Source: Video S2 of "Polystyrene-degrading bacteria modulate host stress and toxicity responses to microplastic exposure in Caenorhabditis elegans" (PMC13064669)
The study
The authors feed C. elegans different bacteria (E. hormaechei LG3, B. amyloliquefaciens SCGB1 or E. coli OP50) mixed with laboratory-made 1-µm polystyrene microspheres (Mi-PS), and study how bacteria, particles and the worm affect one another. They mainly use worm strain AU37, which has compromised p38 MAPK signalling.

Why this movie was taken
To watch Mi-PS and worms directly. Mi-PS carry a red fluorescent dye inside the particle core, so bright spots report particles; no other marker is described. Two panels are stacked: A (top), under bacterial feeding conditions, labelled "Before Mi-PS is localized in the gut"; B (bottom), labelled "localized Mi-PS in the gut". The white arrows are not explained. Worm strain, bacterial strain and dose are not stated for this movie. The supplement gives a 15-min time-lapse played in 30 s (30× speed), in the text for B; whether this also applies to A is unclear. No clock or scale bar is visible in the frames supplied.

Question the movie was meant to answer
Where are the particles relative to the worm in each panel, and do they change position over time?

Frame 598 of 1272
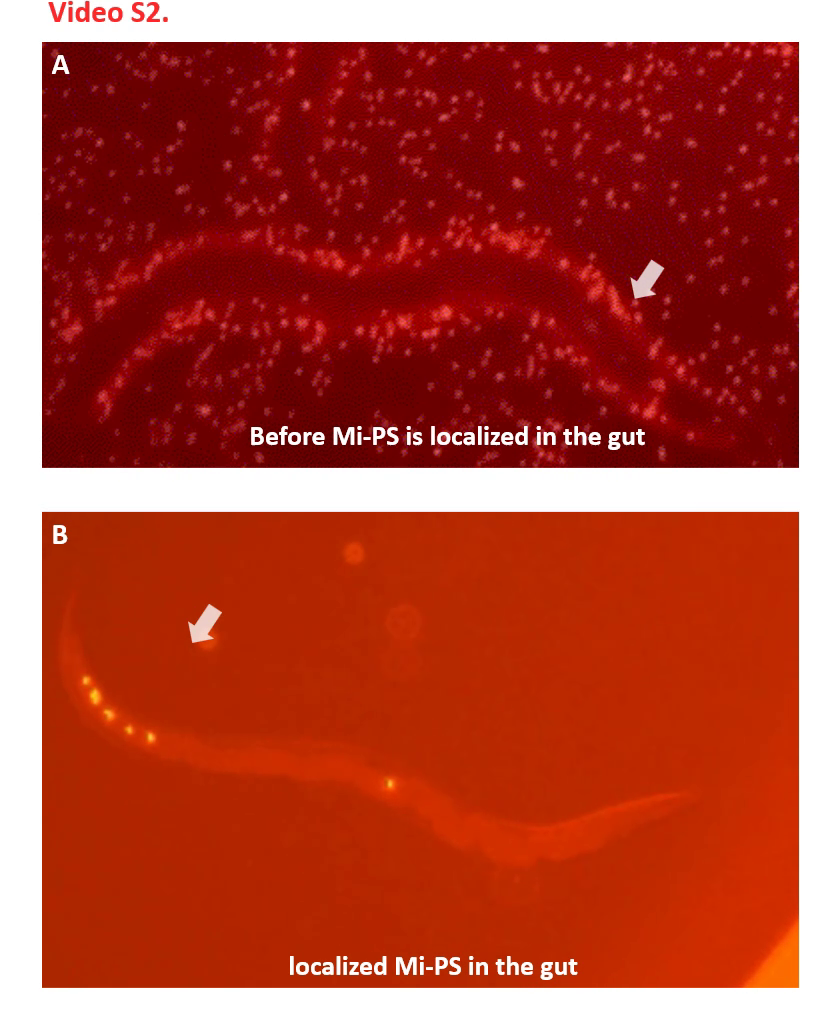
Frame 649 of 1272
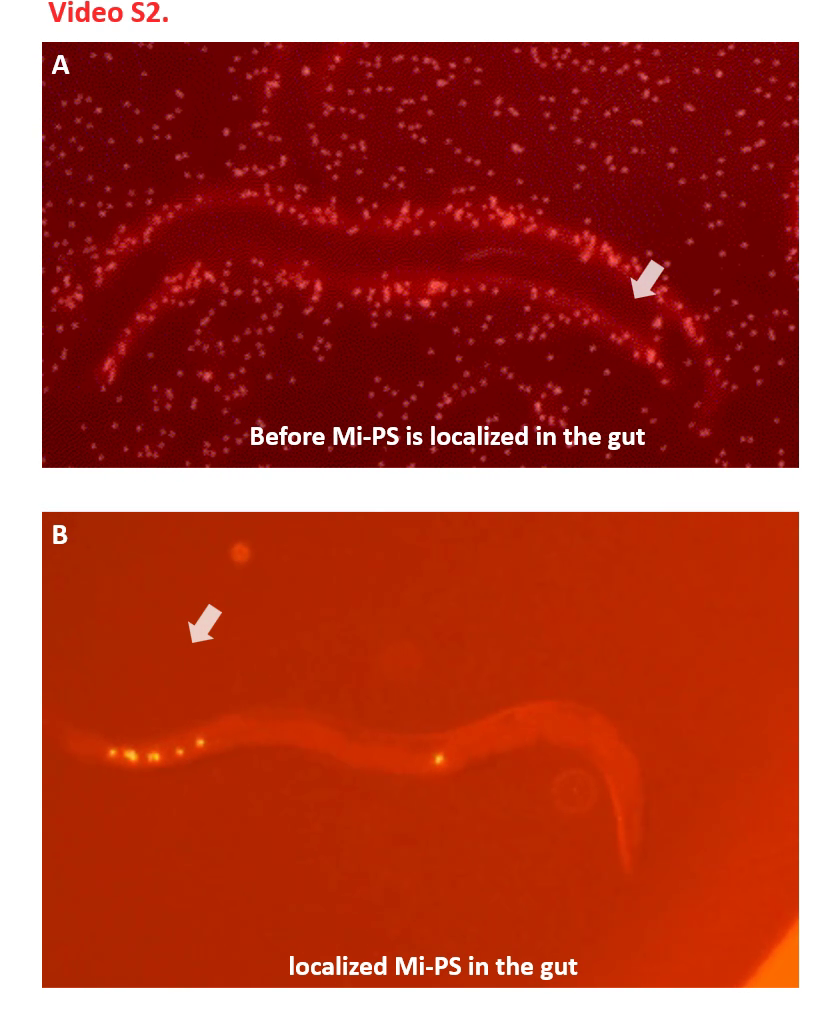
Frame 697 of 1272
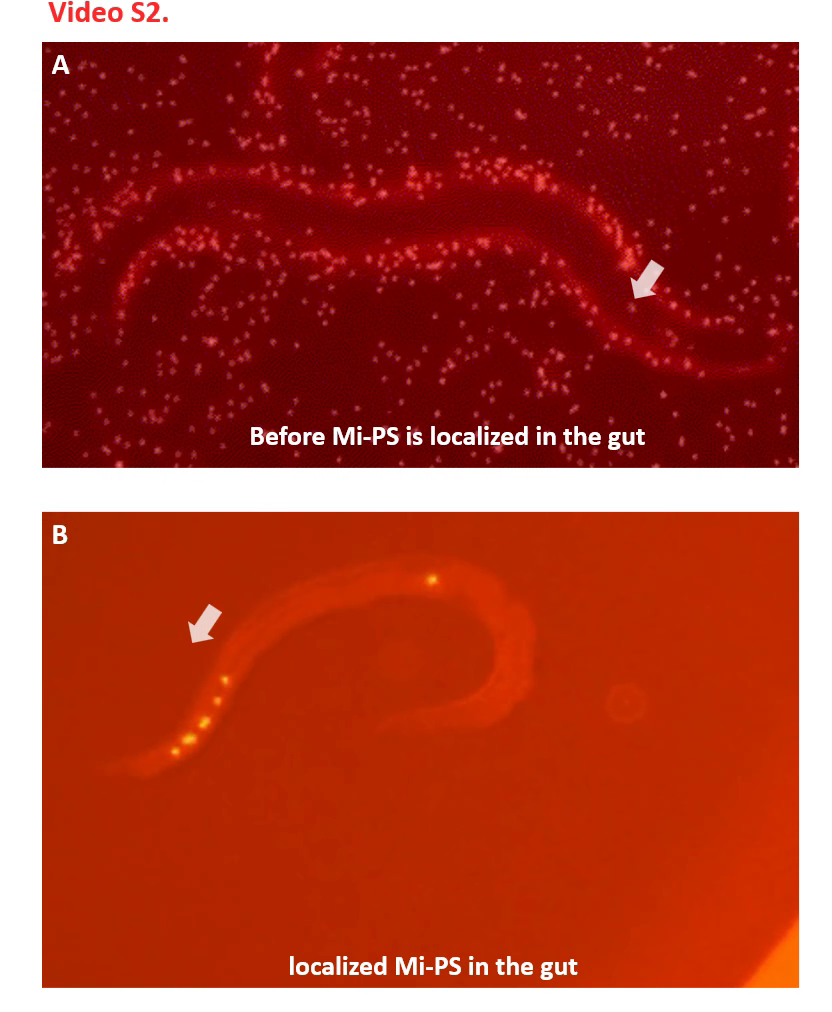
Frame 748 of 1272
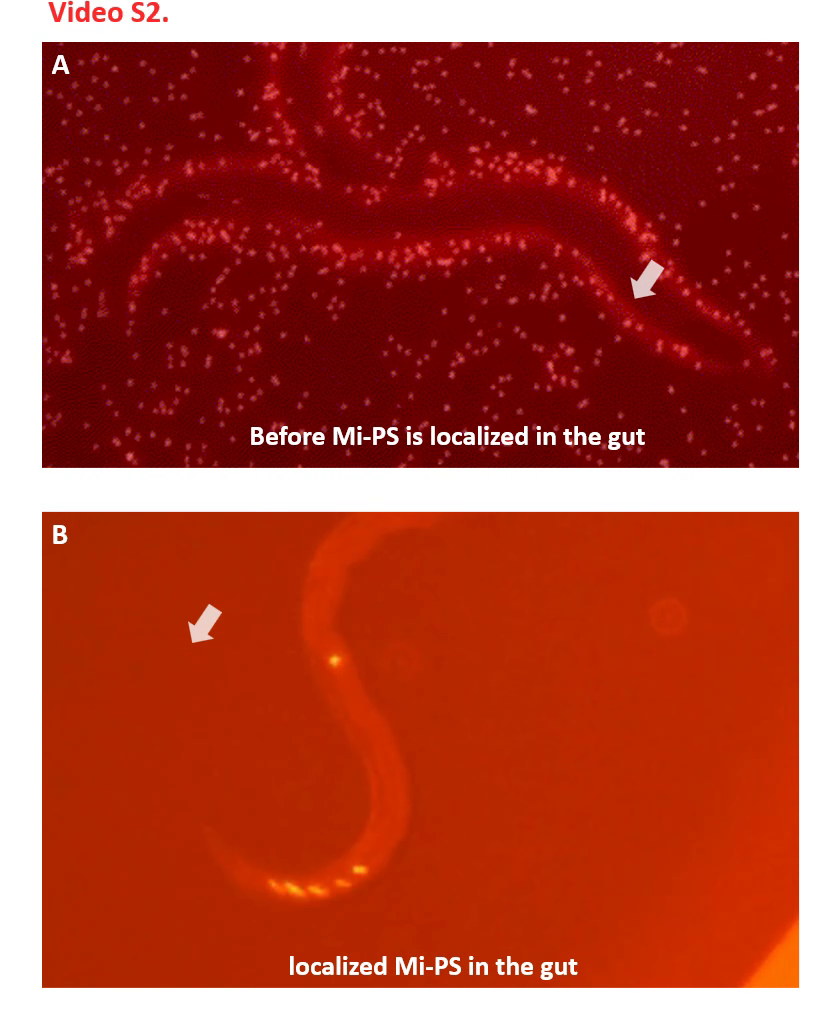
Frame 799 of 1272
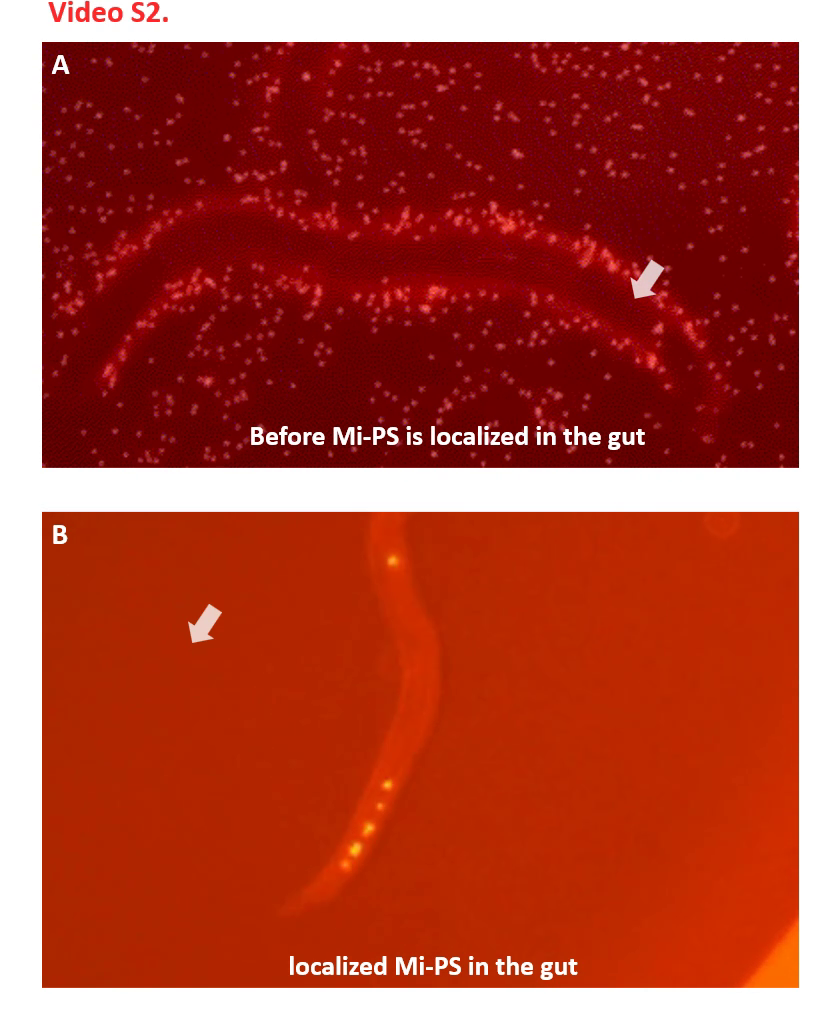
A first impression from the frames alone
Distant batches of cargo move together, as if the gut lumen were hydraulically coupled. Frames: in frame 726 one streak lies in the mid-trunk while a second lies in the far trunk, so the second inward pulse and the departure of the earlier batch overlap. The earlier batch had been creeping slowly as separate spots. Inference: fluid injected or squeezed at one end may displace the whole luminal column, moving cargo far away almost at once, with no peristaltic wave travelling between the batches. Only one such coincidence was recorded; the others are replays.

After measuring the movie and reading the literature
Do distant gut beads start moving together?
In one worm filmed in a short looped clip, groups of swallowed plastic beads lying well apart in the gut moved during overlapping moments, but exact simultaneity held up to a blind timing test only once, over a short distance, while the worm swung its head.

The strongest test came out against the claim as first written. Scoring each stretch of gut separately for change between images, the rear batch in the reader's event does change most at frame 727 among the 12 steps so far, but narrowly (0.40 against 0.30), and it changes more later. The front batch's score there is no different from an empty stretch of gut. So exact simultaneity is not shown for that event. In an earlier pulse, which the reader missed, two windows about 135 px apart both reach their highest score in the same image (frame 640). That is 1 of 2 pulses, in one worm.

The biology matters because a worm's gut is a fluid-filled tube: a squeeze in one place can move content elsewhere. Panel A is one 152-frame clip replayed over and over, and its original images are held 2-3 frames. I rebuilt the loop, aligned it on beads outside the worm and straightened the gut.

What is seen: front and rear batches move in the same short episode. At 726 neither is running. At 727 the front sharpens and begins a tailward run (about 320-329, then 364, then 382 px), and the rear batch's separate spots fuse (minimum/mean -0.12 to 0.50). Outside beads stay sharp and nearly still. The rear's tailward displacement appears only from 730, and a streak reaches 782-804 px at 739, with identity inferred across dark frames.

Why it happens is untested. The idea that cargo injected at the front pushes the whole column has evidence against it: the front batch had entered by 711 without launching the rear, whose leading edge crept on at a similar rate, and the rear centroid first shifted slightly headward. Pulse 1 coincides with strong head movement (8.1), pulse 2 does not (2.2). My width tracking could not exclude a muscle squeeze, and panel A's speed is not given.

The source paper presents the clip as passage of beads. Figures 4, 5 and 8 and supplementary figures S10 and S12 show retained beads, counts, survival or workflow, not transport over time. The nearest paper I opened, PMC9492717, already describes beads moving in bulk backward and forward through this gut; PMC8304684 shows bead clusters cycling.

The most likely reading is ordinary bulk flow. What is left as new is a frame-resolved onset comparison from one resolved pulse, too little to claim hydraulic coupling.

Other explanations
1. Muscle-driven squeeze, including the defecation programme (about 25%; the drive could also underlie the best explanation). FOR: PMC9492717 describes backward then forward bulk flow; the rear centroid first goes headward. AGAINST: trunk motion at 727 is at baseline (2.1); no contraction resolved, though width tracking was too noisy to exclude one. Pulse spacing is 87 frames: 2.9 s if real time (too short for 45-50 s cycles) or 87 s if 30x (near the 71 s bead cycle in PMC8304684). The clip's time base is unknown.

2. Head swing or body movement (about 12%). FOR: pulse 1 head movement 8.1. AGAINST: pulse 2 head movement 2.2, and rear spots move non-rigidly.

3. Separate onsets that overlap, or a travelling wave with a lag of a few frames (about 11%). FOR: front changing since before 711; rear change largest after 730. AGAINST: rear change starts at 727, with the front run.

4. Camera, focus or splice artefact (about 2%). AGAINST: steady outside beads, matching replays. FOR: out-of-order replay samples near 638-639.

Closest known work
PMC9492717 (opened), Suzuki et al. 2022: nearest. Same: fluorescent particles in the C. elegans gut move as a group in backward and forward bulk flow; pharyngeal inflow and body bending are named as redistributing content; pipe-flow model. Differs: measures defecation flow speed and distance; no onset lag between separated batches in the passages read.

PMC8304684 (opened). Same: 1-um beads imaged every 250 ms move as clusters between pharynx and hindgut, period 71 +/- 5 s. Differs: immobilised worms, described as peristalsis; no onset lag in the passages read.

PMC4657007 (abstract only): defecation coupled to locomotion. PMC6499512 (abstract only): pumping and isthmus peristalsis.

Left as new: only a frame-resolved onset comparison, with one resolved pulse in one worm.

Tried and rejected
My first reading, simultaneous onset in 2 of 2 pulses over 270-350 px, was withdrawn after the blind score. Averaging replays blurred phases. Width tracking was too noisy. Rigid sliding as the rear creep: spots at 591-614 at frame 702 moved about 38 px while one at 703 moved about 9, though that one may be outside the gut. Streak smear as proof of real-time recording: panel B at 30x also smears. Panel B spacing: lone spot about 240 px from the cluster (interquartile range 228-241), no comparable transport. Other movies show no gut beads. Searches found no onset-lag study.

